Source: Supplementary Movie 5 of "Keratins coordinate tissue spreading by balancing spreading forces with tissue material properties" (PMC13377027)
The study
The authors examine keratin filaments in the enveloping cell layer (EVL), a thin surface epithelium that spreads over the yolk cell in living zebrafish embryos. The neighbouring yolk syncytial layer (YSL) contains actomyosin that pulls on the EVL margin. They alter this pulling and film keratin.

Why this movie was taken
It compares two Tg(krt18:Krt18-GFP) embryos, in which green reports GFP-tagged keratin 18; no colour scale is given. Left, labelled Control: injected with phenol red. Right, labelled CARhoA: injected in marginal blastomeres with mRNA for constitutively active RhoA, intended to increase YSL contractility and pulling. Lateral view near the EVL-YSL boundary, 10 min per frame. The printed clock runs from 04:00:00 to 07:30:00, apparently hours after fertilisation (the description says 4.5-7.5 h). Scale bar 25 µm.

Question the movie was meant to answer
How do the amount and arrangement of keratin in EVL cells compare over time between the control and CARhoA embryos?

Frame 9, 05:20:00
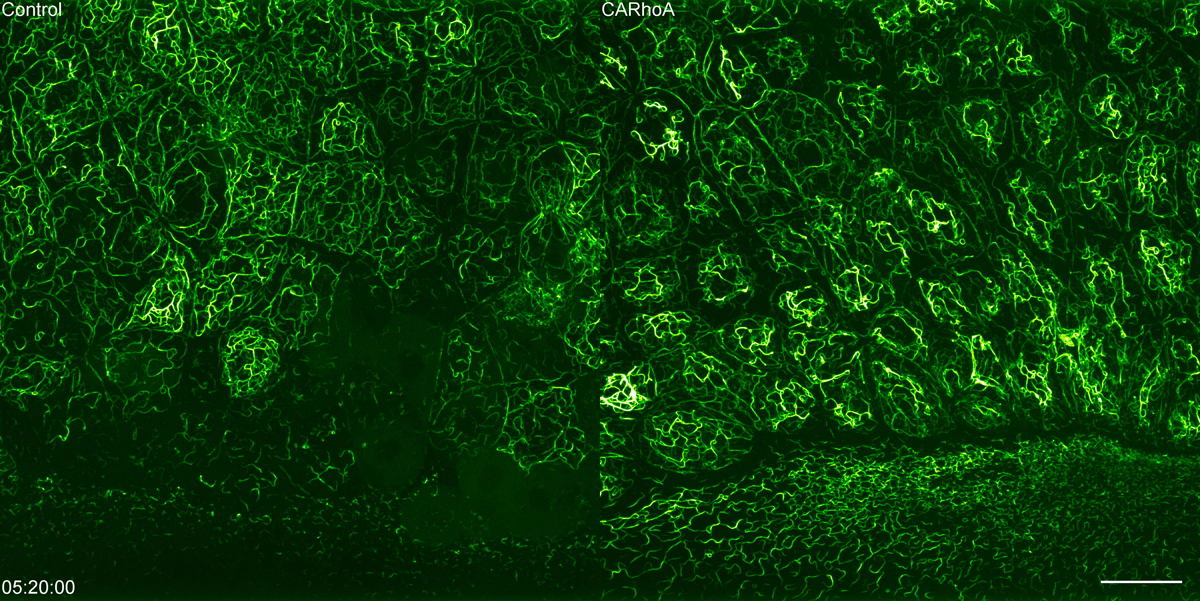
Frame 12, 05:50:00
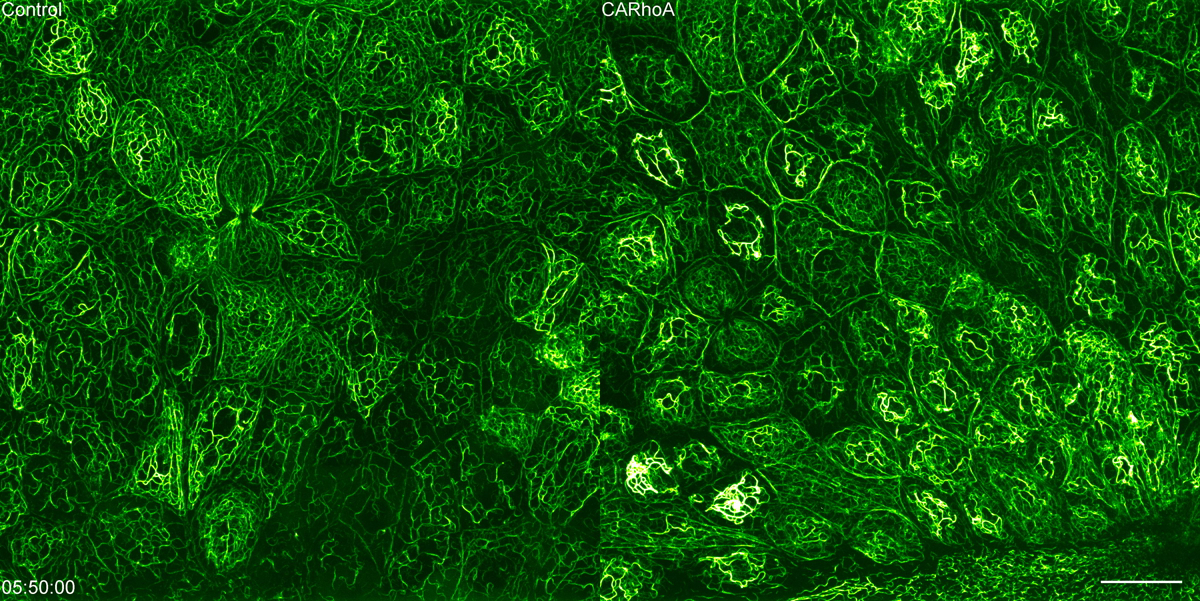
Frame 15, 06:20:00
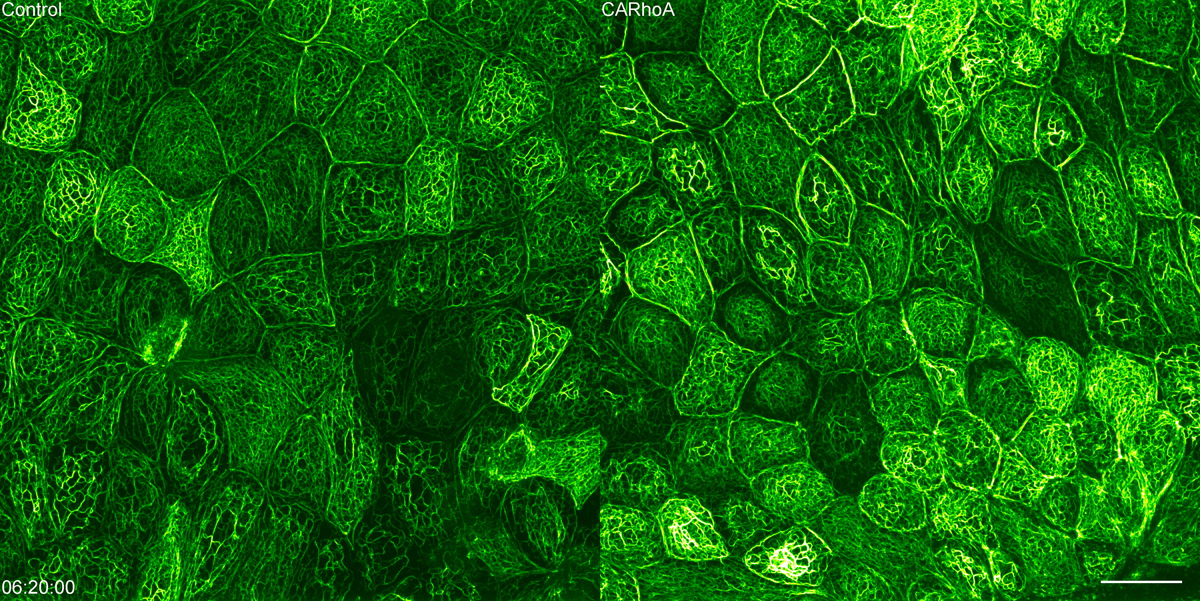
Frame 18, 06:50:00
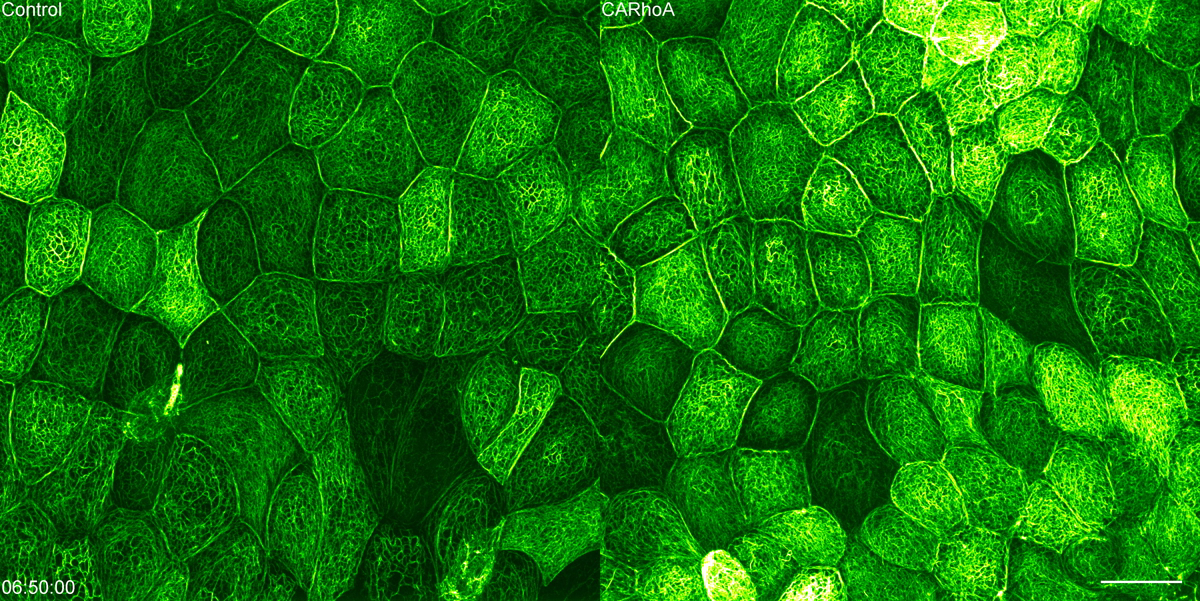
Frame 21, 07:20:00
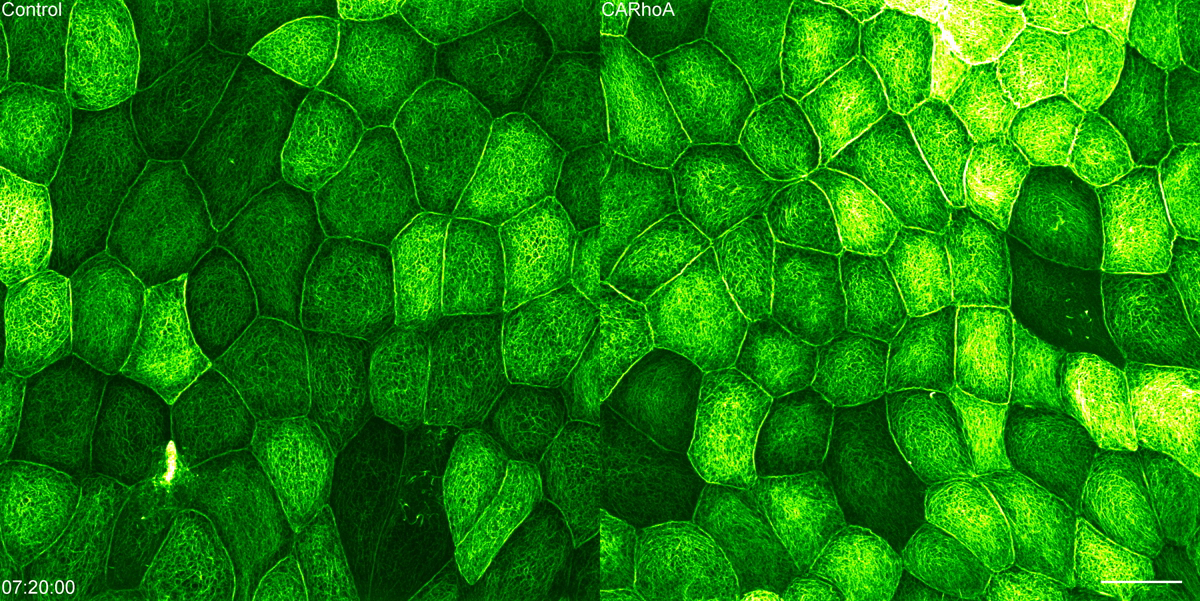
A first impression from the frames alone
Division seems to reset keratin to the fine mesh before non-dividing neighbours lose their coils. Seen: a CARhoA cell dividing around frames 10-11 has fine, curved, nearly parallel filaments and no thick coil, while adjacent non-dividing cells hold coarse, bright central coils. The frame 14 daughters likewise have fine meshes beside neighbours with coils. Those neighbours reach a similar mesh only 30-60 min later. Inference: mitosis may disperse coils or supply unbundled filaments, so the tissue's coil-to-mesh change would partly depend on division history as well as tension. If so, a different number of divisions could shift apparent keratin maturation between embryos. Alternatively, cells that had little coil to begin with may simply be the ones dividing.

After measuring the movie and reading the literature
Fine keratin sometimes, not always, accompanies cell division
In this fish embryo skin layer, daughters in three of six followed divisions kept finer keratin than their neighbours, but the other three pairs did not, one cell became fine 30-70 minutes before it divided, and no mother with a compact coil was seen dividing, so division is not shown to reset keratin.

First, what could not be tested or came out against me. No mother with a compact bright coil was followed through division, so coil dispersal by mitosis is untested. A test matching daughters to non-dividing cells by the mother's CV and brightness partly favoured the first reader. Divisions were not blocked, and there is no nuclear marker.

Early in epiboly many EVL cells carry thick bright keratin coils near the cell centre; by about 6.5-7 h these give way to an even mesh. The first reader proposed that division resets the network to the mesh ahead of neighbours.

The contrast is real in 3 of 6 daughter sets. Two CARhoA interior pairs and one control pair were far finer than neighbours and stayed so. For the CARhoA pairs this holds across disc sizes and against 352 unselected discs. In the other three sets it fails: the margin pair drifted to the 22nd-38th percentile, the frame 14 pair was at 56 and 75 ten minutes after cytokinesis, and a control pair reached 58 and 67.

Division is not required. The cell that divides at frame 19 was ordinary at frames 9-10, then at the 0-3rd percentile 30-70 min before it divided. Of six mothers with data 20 min or more before cytokinesis, three were already very fine (this cell, the frame 10 CARhoA mother, one control), one was uncertain, and two were ordinary.

Simple inheritance is not established either. Among 24 non-dividing cells, frame 9 CV does not predict frame 12 CV (rho 0.04), and the two fine CARhoA pairs are more extreme than any matched non-divider (z -1.6 to -2.0, lowest non-divider -1.6). The still-undivided frame 19 mother is equally extreme (z -2.0), so the excess may mark cells approaching division rather than division itself. One mother did drop sharply in its last ten minutes, so a short mitotic effect is plausible.

I conclude, at about 55%, that division is neither necessary nor sufficient for early fine keratin in these cells. A lasting contribution in some divisions remains possible (25%). This covers two embryos, 10 min sampling and hand-picked neighbours. Movie 7 adds only mixed impressions by eye.

The paper's Figs 1-2 and Supplementary Fig. 2 do not separate dividing cells. Keratin rearrangement in dividing embryonic epithelium is known in mouse (PMC4355630). A nuclear marker at 1 min from G2 onward, including coiled mothers, would decide it.

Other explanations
1. Division adds lasting fineness in some cells (weak form of the first reader's idea). For: D2, D3, C3 daughters, and the matched test for D2 and D3. Against: D1, D4, C2 rebound or never become fine; M6 does it undivided. About 25%. The strong form, a general reset of coils, is under 5%: 3 of 6 sets fail, and 0 coiled mothers were available.
2. Transient mitotic fining only. For: D4, D1, and weakly C2. Against: D2, D3, C3 stay fine. About 15% as the whole story.
3. Low keratin amount makes networks look fine. For: most CARhoA mothers and new daughters are dim (0-11th percentile). Against: dimmer non-dividing cells have higher CV (rho -0.22 to -0.46); D2 daughters stay low at median brightness at frame 16. About 3%.
4. Large apical area. For: M4 and M6 outlines, 708 and 609 um2, are large. Against: no area-CV correlation (rho 0.12, p=0.50, n=32), but outlines snap to the coil in many cells, so this is a weak test. Not ranked separately.
5. Display or saturation artefact. Against: within-frame contrast beside coiled cells, and unselected grid comparison. About 2%.

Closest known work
PMC4355630 (opened): Krt8-YFP mouse blastocysts. Same: live keratin rearrangement during division in an embryonic surface epithelium; late-blastocyst daughters quickly show an extended network. Differs: mouse; no coil-to-mesh change, no comparison with non-dividing neighbours. What is left as new: in zebrafish EVL, filaments stay visible through furrowing, and daughters' fineness varies between divisions (3 of 6 durable). 
PMC13377027 (source, opened): same cells and reporter; division history not analysed. 
PMC7010626 (not opened; abstract): keratin network growth from desmosomes.

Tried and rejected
Pure inheritance of the mother's state: weakened by a check (frame 9 to 12 rho 0.04), so its weight was lowered. Watershed areas failed and are discarded; radial outlines worked only in part. First neighbour coordinates were offset by the tile header, corrected in a check. M6 percentiles use the re-tracked path, not a check. Control C5 excluded: bright condensing body, probably an extruding cell, and the C5b disc lies on a pre-existing ring cell. D5 lies too near the panel edge. M6 daughters' high CV at frame 19 (90th percentile) is furrow-distorted and not used; bundle is about 0.

